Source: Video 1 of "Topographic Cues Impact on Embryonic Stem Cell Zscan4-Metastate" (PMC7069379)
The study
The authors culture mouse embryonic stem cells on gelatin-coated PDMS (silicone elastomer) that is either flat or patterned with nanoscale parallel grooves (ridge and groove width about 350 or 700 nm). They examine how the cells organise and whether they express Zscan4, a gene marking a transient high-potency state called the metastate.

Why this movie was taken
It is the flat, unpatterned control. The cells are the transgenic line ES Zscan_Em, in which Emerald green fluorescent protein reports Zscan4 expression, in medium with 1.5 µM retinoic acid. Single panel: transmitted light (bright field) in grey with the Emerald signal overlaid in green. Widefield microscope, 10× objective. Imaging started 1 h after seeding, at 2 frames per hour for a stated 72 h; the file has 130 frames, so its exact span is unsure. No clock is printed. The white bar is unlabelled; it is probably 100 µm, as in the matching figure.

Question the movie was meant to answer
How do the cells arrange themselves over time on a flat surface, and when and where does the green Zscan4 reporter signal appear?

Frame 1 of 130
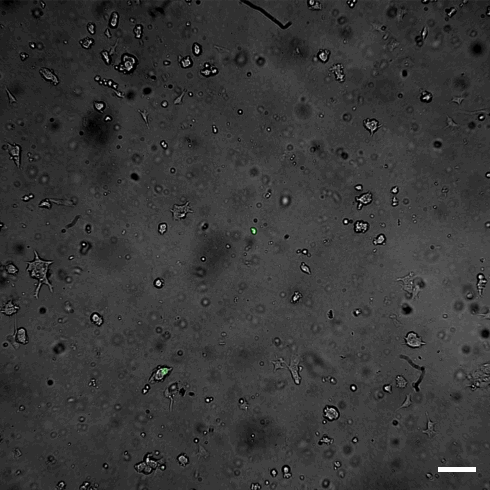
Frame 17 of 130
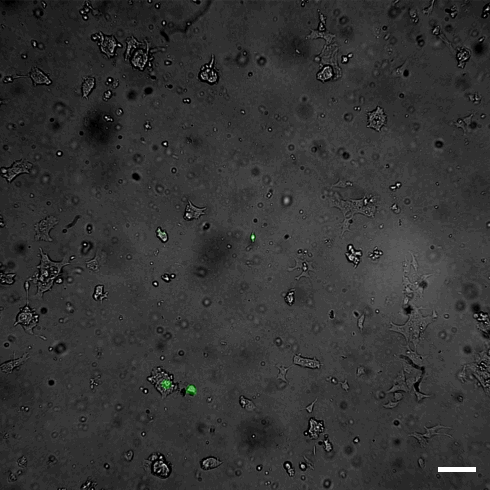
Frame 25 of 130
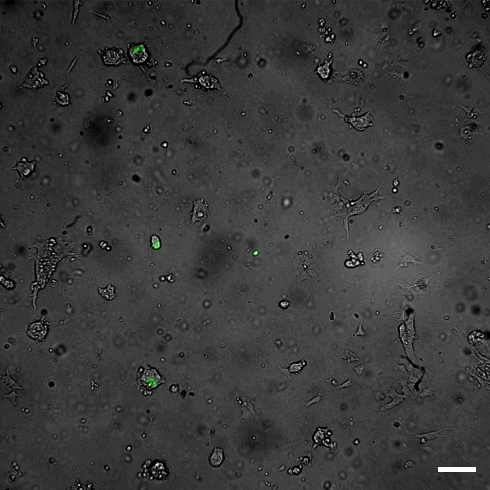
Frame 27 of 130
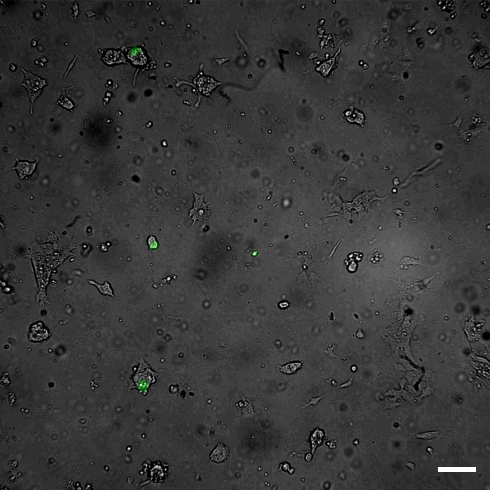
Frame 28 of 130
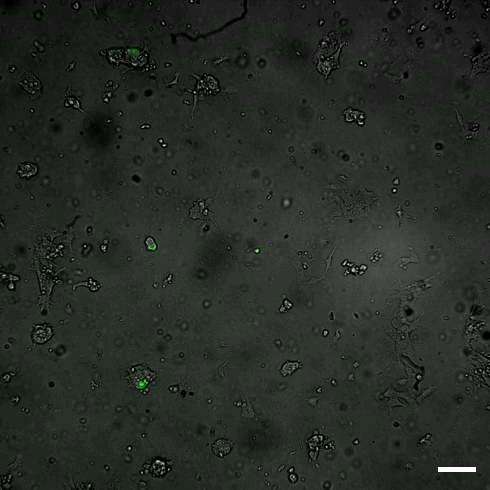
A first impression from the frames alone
The first clearly positive clump appears to become the colony that stays dark longest: a possible refractory lineage after Zscan4 expression. Seen: the contact sheets allow near-continuous tracking of this clump (frames 28, 37, 45, 52, 59, 63, 67, 78, 85, 96), and the dark travelling dome of my later notes looks like the same object. It carries Emerald from frame 1 and loses it by about frame 45. It then grows into a dome and stays dark for about 30 h while other domed and flat colonies light up. Only small patches appear near frame 107. My notes treated these as separate clumps. Known: the Zscan4 state is normally transient. Inference: cells or lineages that have recently passed through it may be slow to re-enter, so history rather than doming could explain the darkness. Alternatively, the positive cells left or died and the dome descends from cells that were never positive. This is one colony only.

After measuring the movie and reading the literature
Early green cells probably died; neighbours built dome
One small clump with green (Zscan4-reporting) cells does become the colony that lights up last, but its two green parts vanished and left debris, so the colony probably grew from neighbours that had not been visibly green and is no good evidence that cells rest after expressing Zscan4.

No stain for death, nuclear marker or lineage label exists in this file, so the fate of the green cells is inferred; and this is one clump.

The first reader tracked the right object. The partly green clump at lower left can be followed into the compact travelling dome. The dome shows no pixel above threshold in any sampled frame from 45 to 102, about 29 hours. It is then late: about 3 hours behind two lower-right colonies at first detection, about 7.5 hours behind at 10% green area, and still only 10% green at frame 129 when they reach 44-45%. Its weak output is real.

The inference to a refractory lineage is what fails. Green occupied only part of the clump, and both green parts were lost. One separates, crawls back, rounds up and is gone at frame 25, with bright beads in its place. The other fades over about three hours and drops below threshold at frame 43. Other green objects keep their brightness across both steps, so these are local events, not display changes. A faint remnant stays with debris shed at frames 48-50 while the dome moves away. Death and shedding is the likeliest reading, about 70%. Switching off inside the dome remains possible.

Video_2 holds one useful comparison. A clump that took in two green cells lost them by frame 37, yet regained faint green within about 9-15 hours and a clear rim by frame 69. A past with green cells therefore does not force a long colony-wide delay. Whether individual cells remember is untested, because those cells may have died too.

Loss of early green is common but not universal. Of 21 early tracks in three movies, 10 lose or fragment their signal, one shrinks to a dot, and 10 stay green, merge, leave or cannot be followed. Two facts weaken it further. Three Video_3 losses fall in a single interval, frames 53-54, while neighbours stay bright. And a never-green clump also leaves a bead cluster behind. So selective death of Zscan4-positive cells is not shown.

The source paper shows this field at four times in Figure 2; its other opened figures are fixed cultures, and I found no account of positive-cell death or refractoriness. Death of strongly Zscan4-positive ES cells is already published from live lineage trees (PMC4834046). What remains new is only the setting and one shedding event.

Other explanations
1. Refractory lineage (about 7%). For: the dome is last at first detection (3 h), later still at 10% area (7.5 h) and dimmest to the end. Against: 2 of 2 green parts probably lost; in Video_2 one clump that took in two green cells lost them by frame 37, yet faint green returned at about frames 54-66 and a clear rim by 69. Those cells may also have died, so cell memory is untested.
2. Positive cells switched off and stayed in the dome (about 20%). For: Zscan4 is normally transient; slow fade at frames 36-42. Against: residue stays with debris that the dome leaves.
3. Colony-to-colony variation or optical shading as the cause of lateness (likely, but compatible with any of the fates above). For: onsets vary among few colonies; the first green shows as the dome flattens at 104-107. Against shading: the compact top colony is bright.
4. Display change, bleaching or focus (<3%). Against: a check.

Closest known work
PMC4834046 (opened by keyword): live imaging and lineage trees of mouse ES cells; strongly Zscan4-EGFP-positive cells were prone to die, and it cites Fujii et al. 2015 (not opened) for the same with a Zscan4-mCherry reporter. Same: bright reporter cells lost in live imaging. Differs: its death calls rest on lineage tracking, its cultures are not RA on PDMS, and no shedding from a growing dome is in the passages read. What is left as new: only the setting and one shedding event.
PMC4740454 (opened by keyword): RA raises the Zscan4 population; Gm12794+ cells arise from Zscan4+ cells; no match for death.
PMC5055476 (opened by keyword): transient MERVL/Zscan4 state; no match for death or re-entry.
PMC6307859 (abstract only): about 30% of ES cells die on leaving self-renewal.

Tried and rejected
Residual green was first measured in a box that missed the debris and repeated. Mean green minus the frame median was dropped because the median flips between 0 and 8. Automatic dome tracking failed after frame 102; hand positions were used. An earlier statement that the dome was late by only about 3 h was narrowed after area-normalising. Treating Video_3 losses as independent was dropped after a check. A death rate for unlabelled cells was not obtained; only one bead-leaving clump was noted in one crop.

